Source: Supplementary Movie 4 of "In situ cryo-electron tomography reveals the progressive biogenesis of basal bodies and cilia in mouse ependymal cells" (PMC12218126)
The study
The authors culture ependymal cells from newborn C57BL/6J mouse brain (telencephalon), induce them to become multiciliated by removing serum, and study how basal bodies and cilia are built, mainly by cryo-electron tomography of cells at day 3 after serum removal. Live light microscopy accompanies the structural work.

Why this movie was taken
It is one of a set that records cilia of different lengths and culture ages in living cells (day-3 short, medium and long; day-10). This one is the day-3 long-cilia example; the paper's long class is 9.89–14.25 µm. No knockdown or drug treatment is stated beyond the dye. Microtubules are labelled with SiR-tubulin (grey here), so cilia appear as bright lines; microtubules in the cell body may also be labelled. Single panel, spinning-disk confocal, ×60 oil objective, 37 °C. Frames 60 ms apart; 100 frames, so about 6 s if every acquired frame is kept. No clock is printed. Scale bar 5 µm.

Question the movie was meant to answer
Do long cilia on day-3 cells move, and if so in what manner, how fast, and how do neighbouring cilia move relative to one another?

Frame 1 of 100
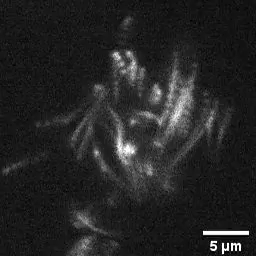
This is the apical surface of a multiciliated ependymal cell, the cell type that lines brain ventricles and helps move cerebrospinal fluid. After serum removal such a cell makes many basal bodies, docks them at its surface and grows an axoneme from each. In mature motile cilia, nine doublet microtubules usually surround a central pair; dynein arms slide the doublets using ATP, and because the doublets are anchored at the base and cross-linked, sliding becomes bending. Basal-body orientation sets beat direction, and coupling through the fluid helps neighbours coordinate. The movie asks whether long cilia at day 3 already have this machinery working, and whether they work together.

SiR-tubulin shows a tuft of already elongated cilia, splayed outward in several directions rather than lying parallel, although small groups share an orientation. Most are nearly straight, but one near the tuft's centre is clearly arched, as an active bend or passive deflection would produce. Continuous segments reach roughly 5–7 µm, probably less than full length because the axonemes leave the thin optical section; the bright spots are probably cilia seen end-on, or microtubules near the cell surface. The divergent orientations could reflect different beat phases or basal bodies not yet aligned. One frame cannot separate these, or show that anything is beating.

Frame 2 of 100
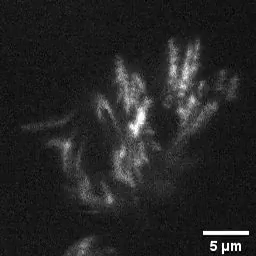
The cilia are moving, and within one 60 ms interval most of the tuft has changed pose. The central arched cilium is no longer recognisable, the spots above it have given way to long streaks, and cilia on the lower left now form sharply bent profiles. Axonemes cannot grow or disassemble that fast, so they must be swinging through the optical section, probably because dynein is already sliding doublets at day 3. The spots' disappearance favours moving cilia over fixed cell-body microtubules.

Movement is uneven: the rightmost oblique cilia and one far-left cilium keep nearly the same orientation, while their neighbours are rearranged. That argues against whole-cell drift, though flow from active neighbours could bend some cilia passively. Mature ependymal cilia often beat above 10 Hz, so one interval could span much of a cycle; a cilium that looks still may have returned to a similar phase, and neither beat rate nor stroke direction can be read yet.

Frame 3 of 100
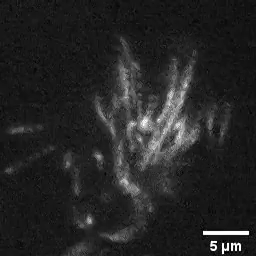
The cilia keep changing pose in a third successive frame, and neighbours now look coupled locally but not across the tuft. On the right, two long cilia lie nearly parallel and lean the same way, and the faint pair beside them seems to have shifted together by about 4 µm while keeping its spacing. If these are the same two cilia, they moved at roughly 65 µm/s, a speed that fits dynein-driven bending, probably with fluid coupling or similarly oriented basal bodies keeping them together. The oblique cilia that looked steady earlier have also shifted, so they were not immobile.

One right-hand line spans about 14 µm, near the top of the long class, supporting the idea that earlier segments were only partial views, although overlapping cilia could lengthen it. The sinuous line at centre, about 20 µm along its curve, must be several cilia. Lower left, bent profiles have become spots and short pieces, as expected when axonemes swing through the section.

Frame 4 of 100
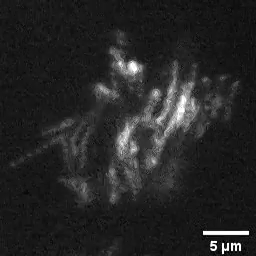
Part of the tuft is already returning to an earlier pose, the first sign that these cilia cycle rather than move at random. After three intervals (180 ms), the upper group again shows compact bright spots, and the right-hand pair again leans as in frame 1 with much the same spacing. The pair has shifted by only about 1 µm since the last frame, while the upright cilia to their left have swung out of the section, leaving steeply tilted or overlapping segments as the spots. The steadiness of the pair could mean a stroke reversal, where cilia slow, or a return to a similar phase after nearly a full cycle.

The left-hand and far-right cilia have not returned, so the array is active but not beating as one unit. On the left, several short, roughly parallel cilia have entered the section together, suggesting local alignment. The faint far-right pair is now mostly spots and cannot be followed, so the 65 µm/s remains a tentative net speed.

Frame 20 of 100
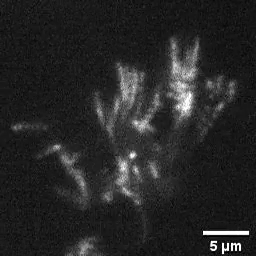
The tuft keeps beating about a second later within much the same footprint, so the cilia are cycling over anchored bases rather than being swept away or just twitching once. The right-hand pair has left the lean of frame 4 and stands upright as it did in frame 2, the upper cilia fan upward, and the far-left cilium lies almost horizontal. This broad arrangement returns about every three frames (180 ms). The simplest reading is roughly 5–6 Hz, but faster beats sampled this sparsely would look the same: about 11 Hz, or even 22 Hz. Neither is implausible, since ependymal cilia in mouse brain slices have been measured at about 11 Hz (PMC2791093) and about 34 Hz at 37 °C (PMC9178357). The earlier 65 µm/s is therefore only a net displacement rate.

Neighbours in a cluster return to similar poses together, while the clusters point different ways. That suggests sustained dynein-driven bending with local coupling, probably before basal bodies share one orientation. The return is imperfect for some cilia, so phase probably drifts. The smeared fan probably records cilia sweeping during the exposure.

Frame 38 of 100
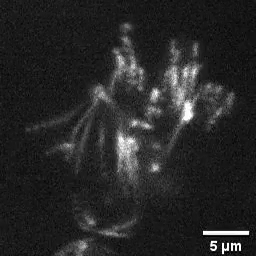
The tuft is still beating at about 2.2 s, and its right side has slipped in phase against the rest, which supports the drift suspected earlier. The right-hand cilia have come back close to their frame-20 poses: two upright tips with spotty cross-sections beside them. The upper, central and left-hand cilia have not. The upper fan has given way to spots and bent pieces, and the short V-shaped pair on the left has been replaced by long, thin, gently curved cilia fanning downward. Both sides still nearly repeat every three frames, so their rates must be close, but over about 1.1 s they have shifted against each other by roughly one frame's worth, about a third of a cycle. The difference is probably 0.3–0.4 Hz, though aliasing leaves its sign and the true rates open.

The tuft therefore seems to hold at least two dynein-driven domains, the upper, central and left cilia keeping time with one another while the right-hand group keeps its own. Coupling is strong within a domain but too weak to lock the whole tuft. Curved cilia near the lower edge appear on a different schedule, perhaps belonging to another group or a neighbouring cell.

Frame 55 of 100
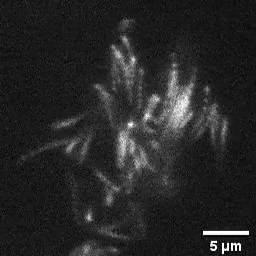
The tuft keeps beating at about 3.2 s with no sign of slowing or of one direction spreading through it, so motility is sustained while its two domains continue to slip past one another. The upper group is again a nearly parallel set with bright bent tips, and it and the central cilia are back near their frame-38 poses. The right-hand pair is not: its two cilia still stand side by side about 2.1 µm apart, but their visible ends lie lower than at frame 38. The far-right group has changed from spots to downward-pointing streaks. The right-hand side has therefore lost about another third of a cycle against the upper and central cilia, as expected if each domain keeps a fairly steady rhythm of its own.

The last three-frame interval returned the upper cilia well, the right-hand pair roughly, and the left and far-right groups poorly, so 180 ms is only an approximate repeat. Neighbours that bend together over fixed basal bodies are probably held in step by the fluid or by aligned bases, a link that weakens between domains. Aliasing still leaves roughly 6 or 11 Hz, or a faster beat, possible.

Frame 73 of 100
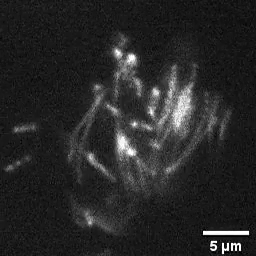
The cilia are still beating strongly at about 4.3 s, and much of the tuft has come back close to its frame-1 pose: the right-hand lean, the two bright upper spots and the oblique far-right cilia all recur. The cilia therefore cycle through a limited set of shapes, and two rhythms that slip have nearly realigned. The far-left and lower-edge cilia have not returned. Over the latest frames the upper and central groups matched after three frames and then after two, as expected for a beat of about 2.7 frames (160 ms), whereas the right-hand group has held close to three (180 ms). That gives about 6.3 and 5.6 Hz, or about 10.4 and 11.1 Hz if aliased once. The two far-left cilia move together, from short outer segments to long lines and back, after 180 ms.

The visible ends of the right-hand pair travel 3–3.6 µm lengthwise but scarcely sideways. These cilia probably beat back and forth in a plane that tilts through the optical section, as expected for ependymal cilia with a central pair; mouse ependymal cilia lacking it rotate instead (PMC8490363).

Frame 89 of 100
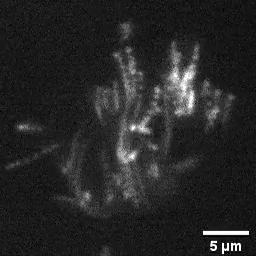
The cilia keep beating at about 5.3 s over the same footprint, with coordination that differs between neighbours. In the right-hand pair, both visible upper ends lie 2–2.5 µm further out than at frame 73 with almost no sideways change. Over the latest cycle they went from far out to nearer for two frames, then far out again together, so these two still share a phase. Anchored bases could not shift that far, so the ends are more likely where bending axonemes cross the section.

The far-left pair, in step at frame 73, has come apart: the upper cilium shows only a short outer segment while the lower spans about 6 µm, and over the cycle they alternated which was long. Their dynein-driven rhythms probably differ slightly and are only weakly coupled by the fluid, whereas the right-hand pair is held together, perhaps by closer or better aligned bases. The small forked segments at the centre keep their place but brighten and fade from frame to frame, so they are probably proximal parts of beating shafts rather than fixed cell-surface microtubules.

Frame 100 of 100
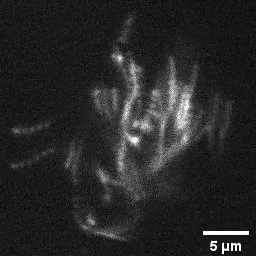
The long day-3 cilia are still beating at the end, about 5.9 s, with no visible loss of vigour, so their motility is sustained and probably powered by a working dynein and ATP supply. Coordination remains local. The right-hand pair's visible ends have moved inward together by about 2 µm, while the far-left cilia, mismatched at frame 89, again show near-parallel segments of similar length. Two weakly coupled cilia with slightly different rates would fall out of step and rejoin in just this way.

Over the final cycle the right-hand pair roughly returns after three frames, the lower edge partly after two, and the upper and central cilia match neither well, so no single rate fits the tuft; 60 ms sampling leaves roughly 6 or 11 Hz, or a faster beat, open. A central S-shaped profile spans about 12 µm, which fits one long cilium bending along its length, or several overlapping. The small forked segments beside it still lie in much the same place, with an arch and a compact spot in the preceding frames, as expected of moving shafts that rise from fixed bases.

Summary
Ependymal cilia grow from basal bodies docked at the apical surface. In motile cilia generally, dynein slides doublet microtubules, and anchoring and cross-links turn that sliding into bending. Here, SiR-tubulin shows a splayed tuft of long cilia that has already changed pose by frame 2 (60 ms), begins to return to its first pose by frame 4, and is still moving at frame 100 (about 5.9 s) within the same footprint. Bending over anchored bases, probably dynein-driven, explains this better than growth or drift. The right-hand group repeats about every three frames (180 ms) from start to end. The upper, central and left-hand cilia repeat slightly sooner, about every 2.7–2.8 frames, and stay in step with one another. The two domains therefore slip past each other, by about two and a half cycles over the movie, and are not locked. Much of the tuft nearly regained its frame-1 pose at frame 73, so the cilia cycle through a limited set of shapes. The two right-hand cilia kept time throughout, whereas the far-left pair fell in and out of step. No wave crossing the whole tuft could be recognised.

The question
The movie answers partly. Long day-3 cilia clearly move: frames 1–4 show rapid pose changes, and frames 20–100 show repeated, sustained beating. In the companion movies, one example each, day-3 short cilia are nearly still while day-3 medium and day-10 cilia beat, so motility seems to come with elongation. The manner is bending and swinging through the optical section. The right-hand pair's visible ends travel about 4 µm lengthwise with almost no sideways spread, which favours back-and-forth beating over wide rotation there, but effective and recovery strokes cannot be separated. Speed is unsettled. The main apparent rates are about 5.6 Hz on the right and 6.1 Hz elsewhere, but 60 ms sampling would show about 11.1 and 10.6 Hz, or rates of 22 Hz and more, in the same way; the early 65 µm/s is only a tentative net displacement rate. Neighbours are locally coordinated, as the right-hand pair (frames 3, 89, 100) shows, but not everywhere (far-left pair, 73, 89, 100), and the domains are not locked together (38, 55, 73).

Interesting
First, one cell appears to carry at least two rhythms about 0.5 Hz apart. The right-hand rhythm keeps nearly the same repeat from beginning to end, while the upper, central and left-hand repeat shortens slightly, from about 2.8 to 2.7 frames; because of aliasing that could be a small speeding up or slowing, perhaps from ATP supply, light or the taxane-based dye. Confidence is moderate to high for two rhythms and low for the drift and its cause; imaging at 300 Hz or more, with unlabelled brightfield controls, would test it.

Second, coordination looks patchy, with aligned clusters pointing different ways. In the day-10 companion cell most of the moving area shares one apparent rate, which here is true of less than half. Basal-body polarity or fluid coupling may be set locally before it is set across the cell. Confidence is moderate for the patchiness and low for the cause, with one cell at each age; mapping basal-foot orientation in the same cells, or raising medium viscosity to alter fluid coupling, would help.

Third, several left-hand cilia repeatedly converge on one spot (frames 1, 38, 73), and a small central fork keeps its place while flickering at the beat rhythm. Both could mark closely spaced bases, touching shafts or a projection overlap. Confidence is low; fast volumetric imaging with a centrin label would decide.

